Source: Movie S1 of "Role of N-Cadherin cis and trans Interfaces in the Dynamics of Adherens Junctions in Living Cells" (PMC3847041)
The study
The authors mutate the binding interfaces of N-cadherin, a calcium-dependent adhesion molecule, and use live imaging and FRET to test what each interface does in cell-cell junctions, in 2D culture and in 3D spheroids.

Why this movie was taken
It is the 2D junction assembly assay. Mouse fibroblast L cells, which lack endogenous cadherins, stably express N-cadherin fused to Venus. Four labelled panels: WT (top left); W2A, targeting the strand-swapped trans dimer (top right); R14E, targeting the X-dimer, a proposed trans intermediate (bottom left); V81D/V174D, targeting the cis interface (bottom right). Cells were dissociated, plated and left 30 min before imaging. Colour appears to code Venus intensity (dark blue low, red to yellow high); the exact scale is not stated. Spinning disc microscope, 40x, z-stacks of 6 images every 2 min for 2 h; printed clock in h:min. Scale bar probably 10 µm (given for the matching figure, not for the movie).

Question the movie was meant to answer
Do junctions, seen as raised membrane fluorescence between cells, appear over 2 h, and do timing, number and persistence differ between the four cell lines?

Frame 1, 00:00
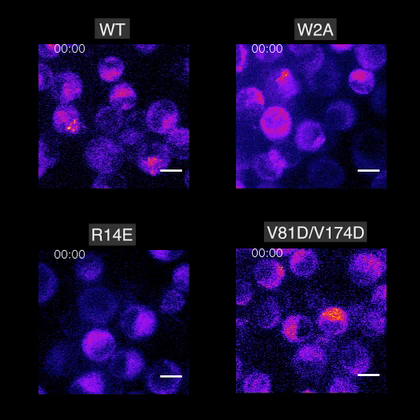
These L cells make no cadherin of their own, so any junction they build should depend on the introduced N-cadherin-Venus. Known from other work, N-cadherin ectodomains on facing cells bind in calcium, probably passing through an X-dimer before swapping their N-terminal strands, while cis contacts line up neighbouring molecules on the same membrane. Catenins tie the tails to actin, which helps hold the clusters. W2A should block the strand swap, R14E the intermediate and V81D/V174D the lateral packing, so comparing the lines asks which step junctions need to form, grow and last.

About 30 minutes after plating, all four populations are still rounded, as expected of dissociated cells that have barely spread. Most N-cadherin-Venus appears to be inside the cells: many carry a bright cap on one side of a dim, rounded zone, probably secretory-pathway or endosomal cadherin pushed aside by the nucleus. Expression varies from cell to cell, most obviously in W2A. Some cells lie close together or overlap in projection, yet no line clearly brighter than the free membrane runs between neighbours in any line. The bright spots in WT and W2A look intracellular rather than junctional. The lines therefore start from a similar, essentially junction-free state.

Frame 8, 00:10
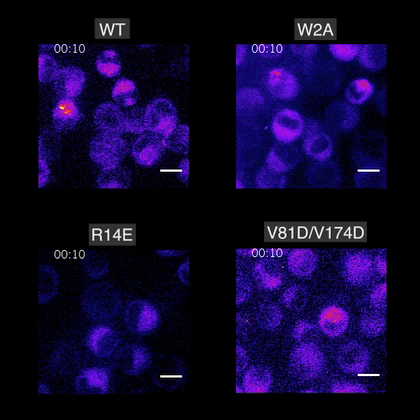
The cells are still in the encounter phase, settling and shifting against one another, and no line has built a convincing junction. In WT, several cells at lower right have drawn into a tighter group, with one moving up against its neighbours. A small brighter spot sits where two of them meet; it could be early trans-bound N-cadherin-Venus, but it could equally be a vesicle or overlapping cytoplasm, so it needs to persist and lengthen.

The brightest intracellular pool in one WT cell swings from the cell's lower side to its upper side, mostly within about 4 min. A weakly attached cell rolling probably explains this better than directed delivery of cadherin, though the pool now faces the neighbour above. In W2A, a cell that looked filled now shows a dim oval, probably its nucleus, as it turns or changes height.

Signal falls broadly in R14E and V81D/V174D, and in several W2A cells, so bleaching or focus drift is likelier than cadherin loss.

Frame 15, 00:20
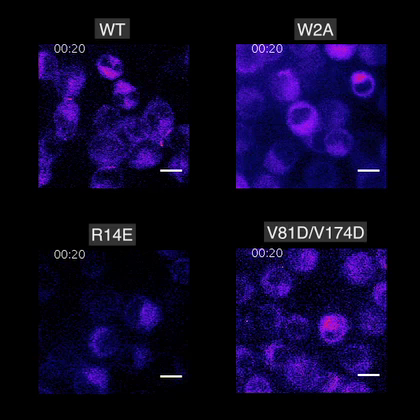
WT cells are now starting to build junctions, with N-cadherin-Venus concentrating where neighbours meet. The lower-right group leads: by 00:12 its spot has become a short streak at the cell border, which makes a nascent junction likelier than a vesicle, and a second short line is gathering along the outer edge of its large right-hand cell. A line also sharpens gradually at the top of the lowest cell. In the upper-left pair, the lower cell moves up against its neighbour by about 00:16, and by 00:18-00:20 a short bright line lies across the contact, brighter than either free edge. That cell's internal pool dims beforehand, but turning or a focus change could explain this, so it need not have supplied the junction. Probably, trans binding traps cadherin diffusing into each contact and cis packing concentrates it.

W2A cells also touch, yet none shows such a line, consistent with a need for strand swapping. V81D/V174D cells mostly jostle, without visible junctions. R14E shows none either, but its dim signal and few clear contacts make that absence weak evidence so far.

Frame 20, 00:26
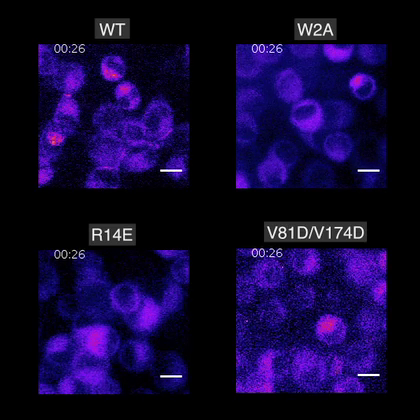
WT cells are keeping and extending their first junctions, which favours trans-bound, anchored N-cadherin over chance overlap. The line joining the upper-left pair persists throughout, as does the one atop the lowest cell. In the lower-right group the short bright streak fades while a longer, fainter line outlines neighbouring borders by 00:26; cadherin may be spreading along a growing contact, though focus could contribute. Two rounded WT cells above touch without a line, so contact alone is not yet enough. The grainy cluster appearing below the left pair within about 4 min is probably vesicular cadherin coming into focus.

R14E signal jumps within 2 min and then holds, too fast and widespread for synthesis. This recovery points to focus drift or altered acquisition, rather than bleaching, behind its earlier dimming. R14E contacts are now visible but still lack lines, making that absence more meaningful. W2A cells also touch without enrichment, and V81D/V174D still shows no clear junction.

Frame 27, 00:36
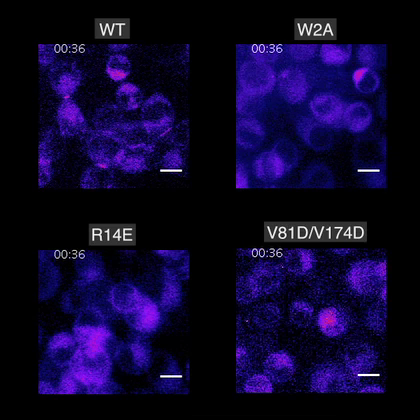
WT cells are strengthening some junctions while remodelling others. Along the outer edge of the large right-hand cell in the lower-right group, the line of N-cadherin-Venus that began gathering around 00:12 becomes straight and bright by 00:30, facing a very dim neighbour, and is still there at 00:36. It has taken nearly 20 minutes to build, which fits gradual trapping of cadherin diffusing along the surface; at this pace delivery of cadherin from inside the cell could also contribute. A fainter line also holds between cells inside the group. The upper-left pair keeps its short line as the cells change shape around it, so the bond probably holds while they shift. The line atop the lowest cell shrinks to a short, bright segment, perhaps through clustering or partial loss of contact. The grainy WT cluster moves and disappears, consistent with a vesicular pool rather than a junction.

W2A cells rearrange and touch side by side, and R14E neighbours overlap more, yet neither concentrates cadherin clearly at the contacts. In V81D/V174D, a small cell becomes visible near the bright one, also without a line; its few clear contacts keep that absence inconclusive.

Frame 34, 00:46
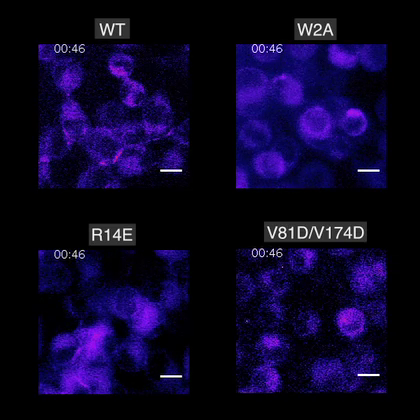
WT cells are extending their junctions into a connected network. Between two cells of the lower group, a faint, broad patch of N-cadherin-Venus that had sat at their border since the previous interval tightens from about 00:40 into a straight, bright streak by 00:44-00:46. This tightening fits clustering of trans-bound cadherin, probably backed by actin. The segment atop the lowest cell persists, while the right-hand line becomes fainter. In the left pair, the bright line narrows to a faint point on a thin bridge as the lower cell stretches toward the group, so the contact is probably being pulled or remodelled. The same cell gains a thin line along its far edge.

R14E shows its first candidate junctions, thin lines within the lower cluster from about 00:40, clearer by 00:44. If they last, losing the X-dimer may delay assembly rather than prevent it; in P-cadherin, blocking the X-dimer slows strand swapping without abolishing it (PMC5206748).

W2A cells keep changing neighbours: the capped cell travels roughly 20 µm and settles beside another without enrichment. In V81D/V174D, the bright cell moves away from its small neighbour, suggesting little adhesion there.

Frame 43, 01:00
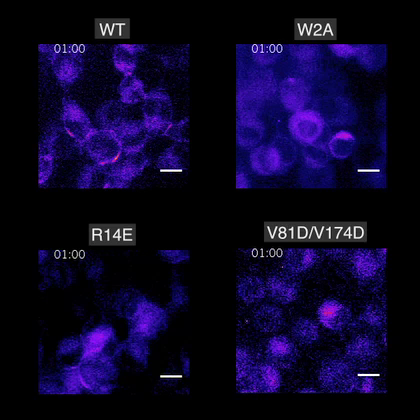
WT cells are consolidating separate contacts into longer, more continuous junctions. The bright streak in the lower group and the shorter segment beside it join by about 00:50 into one curved line of N-cadherin-Venus, which follows a rounded cell's border and is brightest at one end by 01:00. Trapping of more cadherin as the membranes zip together probably explains this. The left cell now holds two contacts: the line on its edge away from the group, where any neighbour is very dim, persists and sharpens, while a broader patch builds where it meets the rounded cell, strongest around 00:56-00:58. Its link to its old partner thins to a faint strand, so adhesion appears to be shifting to new neighbours. The right-hand line persists.

R14E retains thin lines, including a curved one around a rounded cell in the lower cluster, despite a broad late signal drop. This strengthens the case for delayed rather than abolished assembly.

The W2A capped cell meets the central cell by 00:50, then slides around it without enrichment; its bright cap stays intracellular. In V81D/V174D, the bright cell returns to its small neighbour by about 00:54-00:56, again without a line, making absence there more meaningful.

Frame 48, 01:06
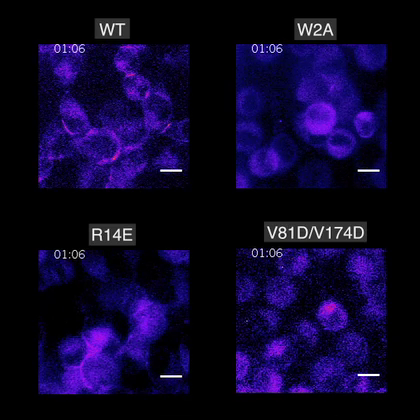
WT cells are now extending adhesion into the chain of rounded cells above the group. The two upper cells, which touched earlier without enrichment, gain a short bright line of N-cadherin-Venus across their contact by 01:06. The lower of the two also gains a bright patch against its large right-hand neighbour from about 01:04. These contacts probably needed time for the membranes to align and trap enough cadherin. The left cell's line lengthens along its edge, while the lower group's curved junction and the right-hand line persist, consistent with anchored clusters.

In R14E, the line curving around the rounded cell is now longer and continues toward its bright neighbour, further supporting slow but lasting assembly.

The W2A capped cell instead slips away from the central cell with no visible tether, as expected of weak adhesion. Another cell now lies against the central one without a line. Short streaks among the upper W2A cells could be overlap or vesicles. V81D/V174D still shows no junction; its bright cell mainly shows a clearer outline, probably from turning or focus.

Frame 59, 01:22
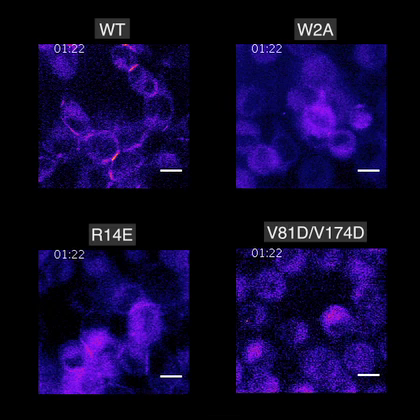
WT cells are now concentrating N-cadherin-Venus into brighter junctions along the chain and the group. The line between the two upper cells strengthens within about 4 min, then lasts to 01:22 as the cells shift, as expected of a load-bearing bond. The patch where the lower of them meets the next cell lengthens steadily into an arc that follows its rounded border, probably as the membranes zip together. In the lower group, the curved junction loses much of its arc while a short, straight segment brightens from about 01:16. Clustering, perhaps with actin tension straightening the border, could explain this. Another line appears just below from about 01:10-01:14, and the group's right-hand border sharpens, while the large cell's outer line fades, so junctions still turn over.

R14E keeps a short line beside its bright cell and gains a thin line below the right-hand cell, possibly a retraction fibre; an arc also starts to form on that cell's upper edge. The long curve blurs out after about 01:10, so my "lasting assembly" was too strong for that contact.

In W2A, a short streak emerges above the central cell by 01:16-01:20; overlap or a protrusion remains plausible. V81D/V174D cells still jostle without junctions; the bright cell's broadening pool remains intracellular.

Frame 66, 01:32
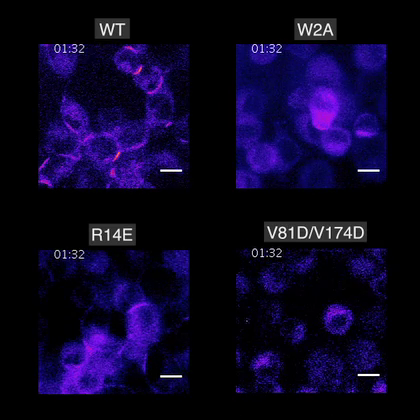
WT cells are recruiting more neighbours while holding the junctions they have. The line between the two upper cells stays bright and tilts as they shift, strengthening the load-bearing reading. The arc where the lower of these cells meets the next in the chain keeps lengthening and now follows roughly 10 µm of its border, probably by trans-capture as that contact widens. A lower-left cell becomes outlined by 01:28, with bright segments along its borders by 01:30, although it may partly have come into focus. The lower group's short segment persists.

In R14E, the arc on the right-hand cell's upper edge, where it faces a dim neighbour, sharpens by 01:28-01:30 and stays bright to 01:32, while the older short line beside the bright cell holds. R14E junctions can therefore form and last tens of minutes, although they remain fewer and weaker than WT lines.

W2A's central bright patch is broad, and the small cell's new edge faces no visible partner, so neither looks junctional. In V81D/V174D, the bright cell's cap becomes a thick ring around a probable nucleus as the whole panel dims, suggesting turning or focus drift; still no junctions.

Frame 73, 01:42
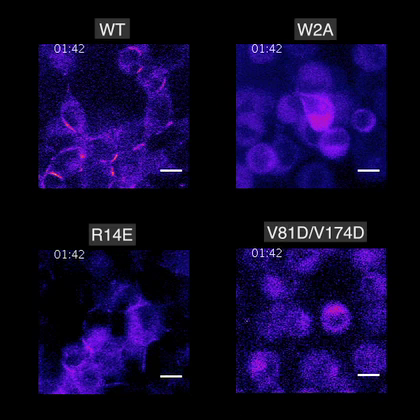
WT cells are now condensing junctions into short, bright segments while others weaken. The lower group's long right-hand border shrinks by 01:36 to a short patch of N-cadherin-Venus that brightens by 01:42, as clustering with actin tension could produce. The left cell's line brightens as the cell tapers, and a bright spot appears by 01:42 where the lower-left cell meets the group. The upper pair's line shortens while growing brightest at about 01:36, holds to 01:40, then fades, so that bond may be loosening or leaving focus. The arc below it, longest near 01:36, thins and is shorter at 01:42, which could be loss of contact or a turn of the rounded cell.

The R14E right-hand cell becomes angular as the arc on its upper edge weakens, but part of it remains, as does the short line beside the bright cell; neither junction has dissolved.

W2A's central cell grows a pointed corner, probably a protrusion, while the small cell's bright edge becomes an even ring, confirming it was not junctional. V81D/V174D recovers signal broadly, favouring focus or acquisition, and its closest pair still shows no line.

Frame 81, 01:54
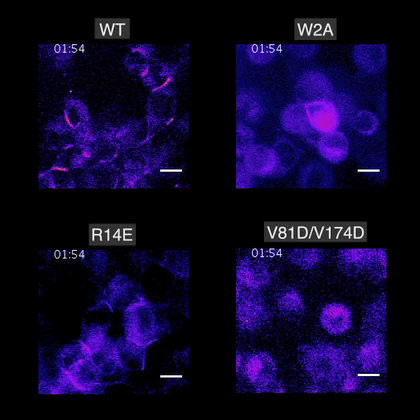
WT cells are redistributing adhesion, with some junctions strengthening as others dissolve. In the upper chain, the arc that had briefly shortened lengthens again from 01:44 and becomes a long, bright line of N-cadherin-Venus by 01:54, so that contact is still strengthening. The line lower in the chain also persists. The left cell rounds up and keeps its junction while its upper strand withdraws from about 01:48, leaving a bright spot, possibly membrane at the old contact. In the lower group, two segments largely fade after 01:44, although the panel's lower cells may also be leaving focus.

R14E now adds several short lines within its lower cluster, growing clearer from about 01:48, which strengthens the case for delayed assembly.

In V81D/V174D, the closest pair separates within about 8 min, without a line or visible tether, consistent with weak adhesion when cis packing is disrupted.

W2A's central cell gains a sharper edge toward its left neighbour, strongest at about 01:44-01:52. The edge also continues around the pointed corner under the cell above, so a thin cytoplasmic rim, protrusion or membrane fold remains likelier than a junction, but a weak contact cannot be excluded.

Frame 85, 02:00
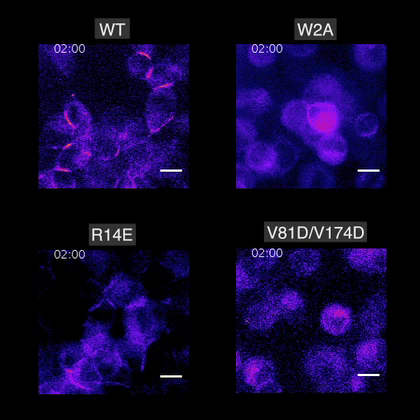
WT cells end the two hours still strengthening junctions as they move. In the upper chain, the patch of N-cadherin-Venus sharpens into a short line while the long junction below straightens and flattens, as tension across a held contact could produce. The rounded cell beneath gains a continuous line along its lower border, probably as trans-bound clusters join. At lower left, a segment brightens by 02:00, while the left cell keeps its junction.

In R14E's lower cluster, the short line beside the bright cell shrinks to a spot, but the broader curved line below it remains bright, as does part of the right-hand cell's upper arc. The thin lines that reach into apparently cell-free space, including the one trailing from the right-hand cell, are better read as protrusions or retraction fibres. Assembly still looks delayed and sparser than in WT, though not clearly less durable.

W2A's pointed corner becomes blunter by 02:00 and its bright edge softens slightly but stays, so it remains an unresolved candidate at best. V81D/V174D's small cell again abuts a dim neighbour without a line. Neither line has shown a convincing junction in this field, although V81D/V174D offered fewer contacts.

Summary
L cells make no cadherin of their own, so their junctions depend on N-cadherin-Venus. Known from other work, facing ectodomains probably pair through an X-dimer before swapping strands (PMC9491697), while cis contacts pack neighbouring molecules. Catenin-linked actin helps hold the clusters.

At 00:00 all four lines are rounded, with mostly intracellular signal and no junctions. WT cells begin concentrating cadherin at contacts by about 00:12-00:20 and join into a network by 00:46-01:00. They then remodel it: lines lengthen, shorten, straighten or fade, yet bright junctions remain at 02:00. Some lines sharpen within minutes, but others build over 20-30 min, such as the arc that grows from a spot at 01:04 to roughly 10 µm by 01:32. Both fit trapping of surface cadherin, probably with clustering and actin tension; delivery from inside could add to the slower ones.

R14E cells show candidate junctions from about 00:40. These lines stay fainter and fewer, and those reaching cell-free space are probably protrusions or retraction fibres, but several last tens of minutes. W2A cells touch and slide past one another without convincing enrichment. V81D/V174D cells meet and separate, also without a visible line.

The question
The movie answers this partly. Junctions appear, and the lines differ. WT is earliest, brightest and most numerous (00:26, 01:00, 01:32, 02:00). R14E is later, with fewer and weaker candidates, but not clearly less durable ones: one curve lasts about 30 min, and an arc formed around 01:16 is still partly present at 02:00. A late start fits P-cadherin, where blocking the X-dimer slows strand swapping (PMC5206748), although early R14E frames were too dim to time it firmly. W2A forms none convincingly despite repeated close contacts (00:26, 01:32), apart from one ambiguous edge (01:54, 02:00). V81D/V174D also shows none, but its cells are sparse.

These absences probably mean slow or weak assembly rather than inability. In the paper's Movie S2, cultures with established junctions show bright borders in all four lines, including short W2A segments. After the calcium chelator, most W2A border signal is gone in the first frame and most V81D/V174D signal within about 20 min, while WT and R14E keep roughly half after an hour. Both comparisons support strand swapping and cis packing as stabilisers. One small field per line, uneven expression, cell density and focus changes prevent firm timing or counts here, and the first 30 minutes after plating were not imaged. Binding states cannot be read from intensity alone.

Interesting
First, WT junctions often condense into short, bright segments covering only part of a contact (01:32, 01:42, 02:00). Actin tension may gather cadherin there. I am moderately sure of the pattern but not the cause; imaging F-actin with N-cadherin while inhibiting myosin II would test it.

Second, bright intracellular caps are common in WT at 00:00 but inconspicuous by 01:32, whereas a V81D/V174D cell still has a large pool at 02:00. Junctions may draw on or retain cadherin from this pool, but cell turning and focus make my confidence low. Photoconverting the pool, with a surface label and full-depth stacks, would show where it goes.

Third, R14E cells become angular and display thin lines, some reaching apparently cell-free space (02:00), while W2A cells stay mostly rounded. R14E may retain enough adhesion to support spreading or leave retraction fibres; substrate attachment could also explain it. Confidence is low to moderate. Membrane and actin markers in expression-matched cells, with and without calcium, would separate these possibilities.

